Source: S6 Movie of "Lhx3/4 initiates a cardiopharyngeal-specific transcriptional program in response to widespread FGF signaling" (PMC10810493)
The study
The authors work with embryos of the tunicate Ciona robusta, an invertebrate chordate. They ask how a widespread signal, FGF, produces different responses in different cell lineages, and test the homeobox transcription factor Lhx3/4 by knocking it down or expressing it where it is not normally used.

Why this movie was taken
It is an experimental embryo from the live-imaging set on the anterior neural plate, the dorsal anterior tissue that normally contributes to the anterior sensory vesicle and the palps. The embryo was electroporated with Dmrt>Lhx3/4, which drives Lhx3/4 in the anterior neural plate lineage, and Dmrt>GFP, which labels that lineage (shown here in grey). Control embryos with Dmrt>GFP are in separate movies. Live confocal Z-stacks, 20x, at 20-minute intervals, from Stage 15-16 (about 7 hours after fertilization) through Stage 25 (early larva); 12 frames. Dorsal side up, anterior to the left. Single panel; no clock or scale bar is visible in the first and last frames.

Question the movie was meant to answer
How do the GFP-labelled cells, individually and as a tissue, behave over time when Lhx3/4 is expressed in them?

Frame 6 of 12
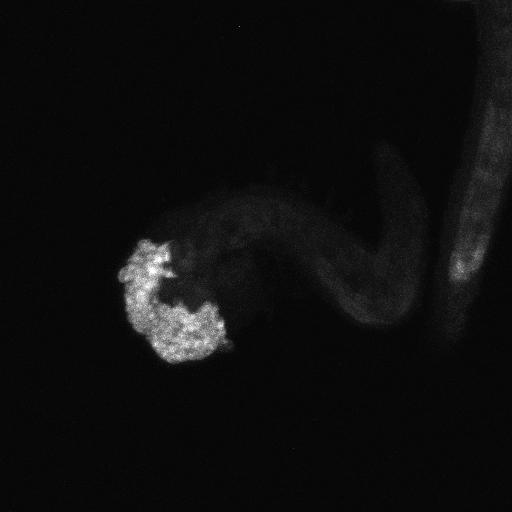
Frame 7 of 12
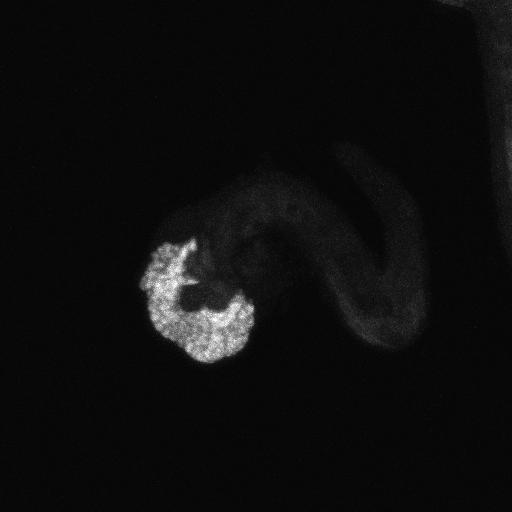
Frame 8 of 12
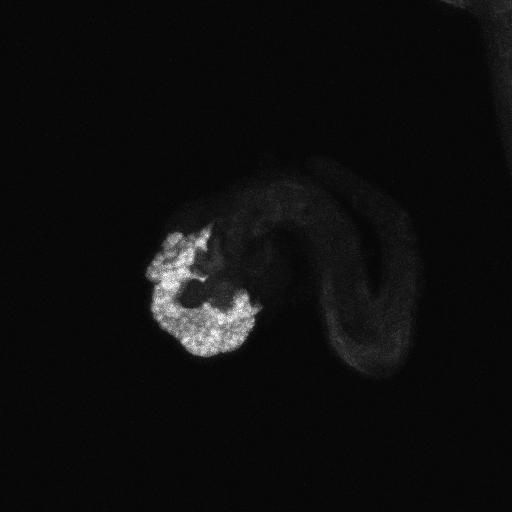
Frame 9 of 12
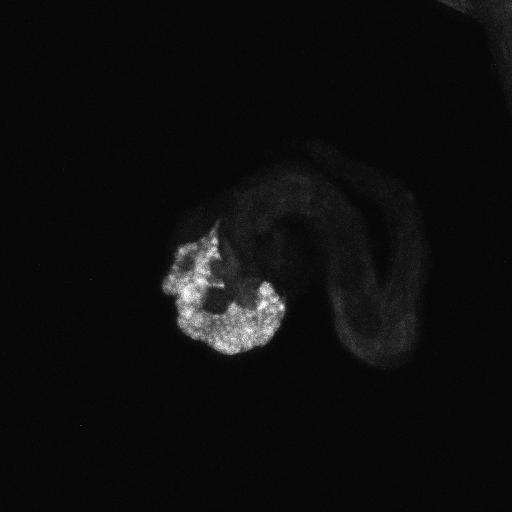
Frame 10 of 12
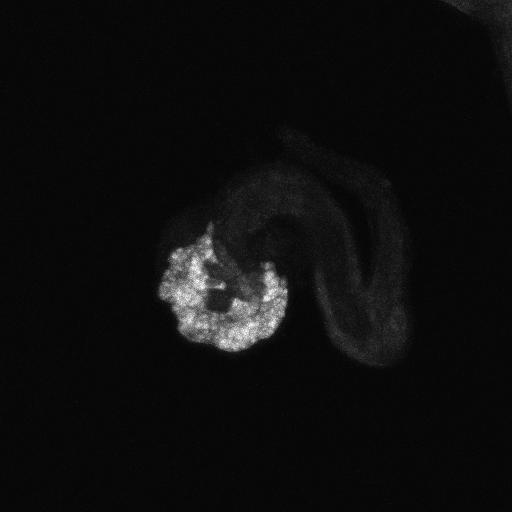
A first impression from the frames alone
The anterior neural plate stays broad, with a lumpy edge at the head contour, and may be an open or everted brain. The frames show a wide horseshoe whose labelled area ends larger than it began, a notch that never fully closes, and a beaded outer edge with little tissue visible beyond it on the anterior and opposite-arm sides. Earlier notes record that the control movies close and compact. Established work shows that tunicate embryos with failed anterior neural closure can have exposed brain tissue. My inference is that these cells may remain on the surface, not covered by epidermis, so that a fate change under Lhx3/4 appears as a closure defect. Unlabelled epidermis could be too faint to see.

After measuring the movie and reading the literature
Sea squirt brain precursor stays open and uncovered
In this sea squirt embryo with the heart-lineage gene Lhx3/4 switched on in future brain tissue, that tissue stays a broad open horseshoe reaching the head outline, matching the authors' own report that such tissue fails to fold in and is left uncovered by skin in 138 of 200 embryos.

The test this claim most needs, a section or epidermal marker showing whether skin covers the brain precursor, cannot be run on this movie: it is one projected channel of an embryo that rolls. The test closest to it, the unlabelled rim, came out for the claim in 1 of 3 Lhx3/4 movies and against it in 2 of 3.

What is seen in this one embryo is clear. The labelled plate opens into a horseshoe and ends as a ring-like cluster with an unlabelled hole. Its area grows by 24% and solidity falls from 0.83 to 0.65, then recovers to 0.73. In frames 1-3 a thin rim lies outside the label; in frames 5-10 the share of outward rays that meet background within 8 px is 0.43-0.61, from 0.07-0.16 at the start. Scaling the cutoff to brightness keeps this change, with a partial return by frame 12. The lumpy edge is visible but no rougher than in controls by a weak measure.

Several results count against reading eversion from these signs. S7 and S8 keep a rim and do not grow on the main area measure. A looser cutoff narrows their difference from S6. In control S4 the label also touches the outline, and control S5 has a central hole.

The first reader's inference is still supported, because the authors tested it in fixed embryos. Figure 5C shows Lhx3/4 cells bulging from the dorsal trunk, described as not covered by epidermis, while control cells are covered; the neural plate defect was scored in 138 of 200 against 0 of 200. Figure 5J shows a labelled mass projecting above a larva. The text, using stills from this movie, says the plate fails to invaginate and narrow. Larval cell numbers are similar, so added cells are unlikely. Ten of 61 closure genes are down, which the authors link to the failure; this is correlation, and the cause is untested. I put 0.75 on this particular embryo being uncovered.

The nearest other opened paper reports closure defects in 40% of Ciona embryos after Pax3/7 knockout at the plate border. What is left as new is only the measurement of one embryo, and a possible range of severity that viewing angle could equally explain. The finding is real in its main parts, correctly read, and already reported with counts, so I score it low.

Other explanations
(a) Viewing angle puts covered dorsal tissue in profile. For: rolling, rim kept in S7 and S8, rim partly back by frame 12. Against: it does not explain the open horseshoe or the fixed lateral view. 0.15 as the whole account of the contour sign, about 0.4 as a contributor.
(b) Epidermis present but too thin: 6-8 px blur would hide it. Against: a rim was visible in frames 1-3. 0.1.
(c) Normal surface position of labelled palp-territory cells. For: control label also reaches the contour. Against: no palp-like tips form in the Lhx3/4 movies, and the paper reports no palp extension. About 0.2 as contributor to the anterior edge.
(d) Ill health: the tail is strongly bent. Against: the tail extends, and S7 and S8 tails extend too. 0.05.
(e) More cells. Against: larvae 170.8 control (n = 5) vs 178.5 Lhx3/4 (n = 6). Under 0.05.
Contributor figures overlap and do not sum to 1.

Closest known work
PMC10810493 (source, opened by passages): same construct, movie and conclusion, with scored embryos; what it lacks is a measurement of area or rim in the movie. Nearest other paper, PMC9511217 (opened by passages): Pax3/7 knockout in Ciona neural plate borders gives closure defects in 40% (n = 100, 22% unclear) by phalloidin. Same: incomplete closure in Ciona. Differs: loss of a border gene, not a heart-lineage gene misexpressed in brain precursors. PMC12752508 and preprint PMC12262576 (abstracts only): Lmx1/Cdkn1b/Msx circuit for Ciona closure. The 'bugeye' open-brain mutant is a lead from memory; the search did not find it. Left as new: only the movie numbers, from one embryo.

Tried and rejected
Edge roughness: no clear trend, not above controls. Whole-embryo mask distance: mask leaked into neighbours or background (e.g. control S5 from frame 4), so not used. Ray profile with a fixed cutoff depends on label brightness; repeated with the cutoff scaled to brightness, which kept the S6 vs S7/S8 difference at 3% but narrowed it at 6%, where S7 reaches 0.44 and S8 0.42 against 0.51-0.81 in S6 frames 5-12. Fixed-threshold area: S6 6061 > 8888 px, but inflated by rising brightness, and in control S4 it merges other labelled cells (8261 > 18578), so not used for comparison. Central hole as a sign of openness: also in control S5. Euler number: texture noise.

